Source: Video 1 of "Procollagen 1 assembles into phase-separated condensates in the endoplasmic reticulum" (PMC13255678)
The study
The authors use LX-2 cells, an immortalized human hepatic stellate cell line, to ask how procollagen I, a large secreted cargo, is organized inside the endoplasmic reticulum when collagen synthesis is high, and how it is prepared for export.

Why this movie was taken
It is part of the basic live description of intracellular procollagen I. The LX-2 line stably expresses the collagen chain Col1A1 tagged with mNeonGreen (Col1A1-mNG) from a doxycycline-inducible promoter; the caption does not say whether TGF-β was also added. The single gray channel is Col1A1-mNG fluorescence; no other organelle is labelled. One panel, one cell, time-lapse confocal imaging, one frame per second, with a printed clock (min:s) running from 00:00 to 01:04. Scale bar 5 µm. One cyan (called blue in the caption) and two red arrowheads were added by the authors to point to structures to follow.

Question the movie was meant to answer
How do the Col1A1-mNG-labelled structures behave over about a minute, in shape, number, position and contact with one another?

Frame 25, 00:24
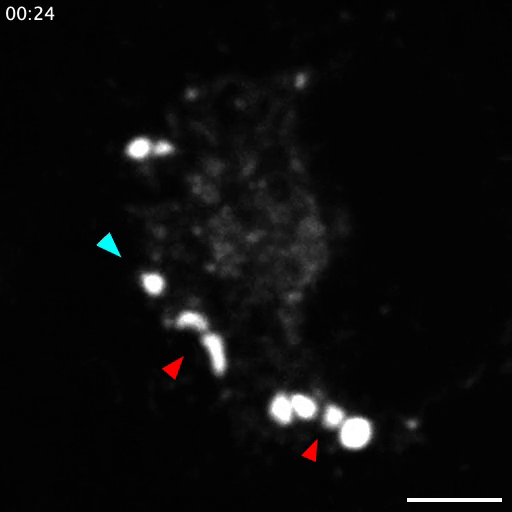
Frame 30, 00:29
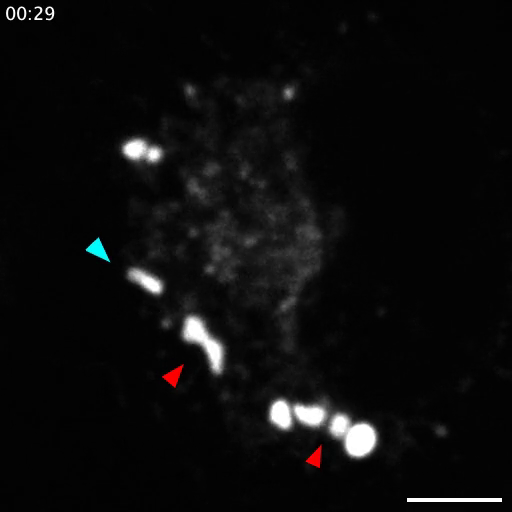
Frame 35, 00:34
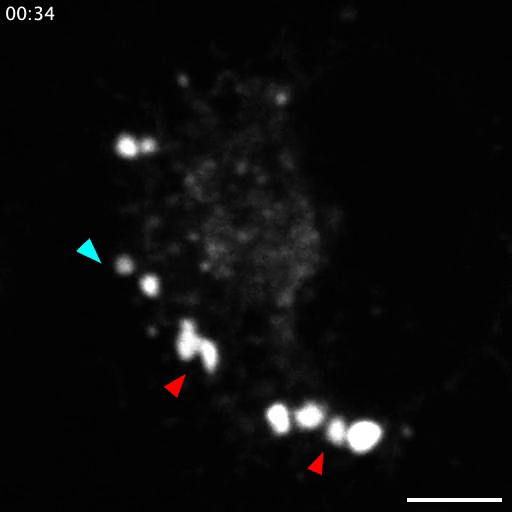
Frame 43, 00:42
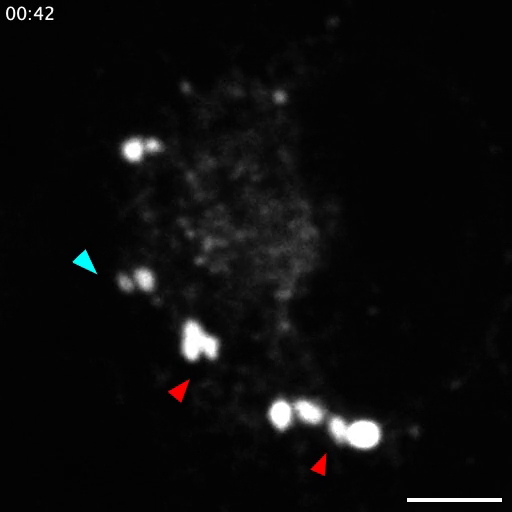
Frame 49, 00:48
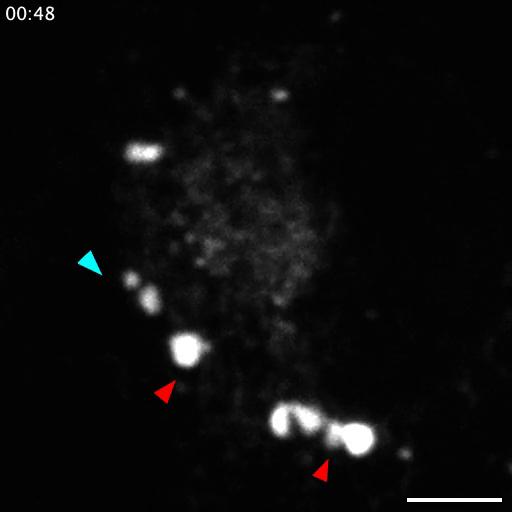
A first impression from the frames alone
Procollagen deposits part, re-meet, bridge, stall, then become one body in about 20 s. Seen: the partners are separated by a clear gap at 00:20-00:22. They meet end to end at 00:24, a bright neck links them at 00:27-00:29, and the neck thins and the pair folds side by side at 00:31-00:35. The inner partner then shrinks to a side bud, and one compact body about 1.7 µm wide remains from about 00:51 to 01:04. Two other joinings, at 00:06 and 00:17, take only 1-3 s. Inference: the stall at the neck suggests a barrier set by neck opening, intervening ER membrane or a viscous skin, not simple droplet coalescence. The smaller body shrinking into the larger resembles pressure-driven drainage, but saturation and depth overlap could mimic it.

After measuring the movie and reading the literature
Two collagen droplets touch, pause, then merge
In one liver cell, two collagen-filled droplets lay pressed together for about 4 seconds without visibly joining, opened a bright bridge within one second, paused part-way, and formed one compact body about 20 seconds after the bridge appeared.

The cause could not be tested: no ER membrane label, no unsaturated z-stack and no photoconversion exist for this event. What follows is one cell.

The source paper uses this movie to show that procollagen bodies in the ER fuse and split, and its red arrowhead marks this pair as fusing. Fusion itself is not new. None of its eight figures shows this pair or times a joining.

The sequence the first reader described is real. The partners begin side by side, part at 20-22 s, and press together at 23-26 s with a dim line between them. At 27 s the link jumps from grey level 117 to 234 in one frame. It dims at 31-35 s while the pair folds, brightens at 36 s, and one compact body about 1.76 µm across remains from 48-49 s.

Is this a pattern? Of four joinings I could measure, three show the same start: side by side for about 4-12 s, then joined within one frame. The fourth joins on arrival. The part-way pause occurs in one of four. One further pair shows a bright link that is lost without merging, so a bright link alone does not mean fusion.

The direction of transfer needs correcting. Before the bridge the inner, elongated partner held about 57% of the clipped signal; at 31-35 s it held about 36%, level for five seconds, and then the rest moved. The larger body emptied into the smaller, so small-into-large drainage by pressure is not supported. This is one event, in saturated pixels, and the total signal rises about 10% meanwhile.

Overlap in depth is a serious rival. In simulations matched for size and clipping, complete stacking fits badly, but partial offset stacking in a thick optical section fits area about as well as merger. The compact outline, stable for 15 s, and the stepwise transfer favour a true merger, which I put at about 80%.

An ER-membrane neck is my leading cause of the wait and pause, at about 45%. Antitrypsin-filled ER inclusions touch without luminal continuity, which makes contact without joining plausible. Slow viscous merging, a sticky surface, or a pre-existing ER tube remain open. Video 2 does not settle it: bodies look distinct for minutes, but pairs were not tracked, and the bleached body slowly gains signal as its neighbour loses it.

PDIA6 condensates in the ER already fuse and split on film. What is left is a modest lead: in this cell, touching and joining look like separate steps.

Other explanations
1. Viscous coalescence slowed by size and cell movement, no membrane gate (about 25% as the main cause). For: larger products take longer (roughly 330, 400, 960 px; about 3, 7, 20 s). Against: under 2-fold in length versus about 7-fold in time; does not by itself give a wait and sudden joining. Too few events to fit a law.
2. Sticky or gel-like skin on the condensate (about 15%). For: waits at contact. Against: other pairs join or split in seconds; the paper's FRAP t1/2 is 73.5 s.
3. Overlap in depth mimicking the merger (about 15-20%, raised after the matched simulation). Observed area ratio 1.01, clipped-area rise about 1.8. Simulation matched to pre-joining size and clipping: thin section: merger 0.79 and 1.94, offset stack 0.75 and 0.73, full stack 0.33-0.63; thick section: merger 0.86 and 2.9, offset stack 0.84 and 1.66, full stack 0.57-0.68. Full stacking fits badly; a partial offset stack in a thick section fits about as well as merger. No model reaches 1.01. In a check the low-gain settings did not discriminate. Against overlap: compact rounded outline for 15 s and stepwise signal transfer.
4. Saturation or focus: cannot make the gap or the unclipped saddles (51-219), but the 31-35 s dip could partly be tilt out of focus, and necks at 27-30 s and after 36 s are near clipping.
5. The pair was always linked by an ER tube, so condensate flowed with no membrane fusion at 27 s. Not excluded.

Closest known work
Nearest opened:
PMC12431857: PDIA6 condensates in the ER lumen fuse and split, FRAP t1/2 78 s, filmed at 0.5-1 s. Same class of event. Left as new, as far as the passages read show: the wait before joining (3 of 4), the part-way pause (1 of 4), and transfer from larger to smaller (1 event).
PMC13255678 (source): labels this event fusion; no kinetics.
PMC5102109: Z-alpha1-antitrypsin ER inclusions touch but their membrane contacts almost never show luminal continuity by serial EM. Supports contact without joining; different cargo, immobile matrix.
PMC8486381: ER tubules limit proinsulin Akita condensate size; EGFP-hCOL1A1 puncta less mobile than the diffuse pool. No pairwise fusion kinetics in passages read.
PMC8993113: alpha1-antitrypsin liquid-to-solid change in ER inclusions; no such fusion in passages read.
Not opened, abstracts only: PMC5562884 (yeast atlastin-like Sey1p tethers liposomes, only a fraction fuse); PMC11788481 and PMC8811844 (arrested condensate coalescence).

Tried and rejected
First crop cut off the upper partner, redone; red arrowhead removed by using the blue channel. Rejected: repeated frames, bleaching, whole-field focus change. 'Smaller drains into larger' rejected by pre-bridge sizes.
Withdrawn from the first draft: (a) the four-body chain as clean evidence of a barrier: by eye it stays lobed, but components above grey 235 vary from 5 down to 2 and pairs were not tracked; (b) Video 2 as evidence of a barrier: peak counts vary 9-13, apposed pairs 0-6, with none at 45 s, pairs not tracked, and the bleached body slowly gains signal; (c) depth overlap as well excluded.
Tracker output after a merger, for the top pair after 15 s, and for cyan before 3 s is invalid and not used. Watershed cuts at 27-30 s and after 36 s lie near clipping; the direction claim rests on 20-26 s versus 31-35 s. Searches 21-24, 33, 34, 38 returned no report of stepwise procollagen droplet fusion.

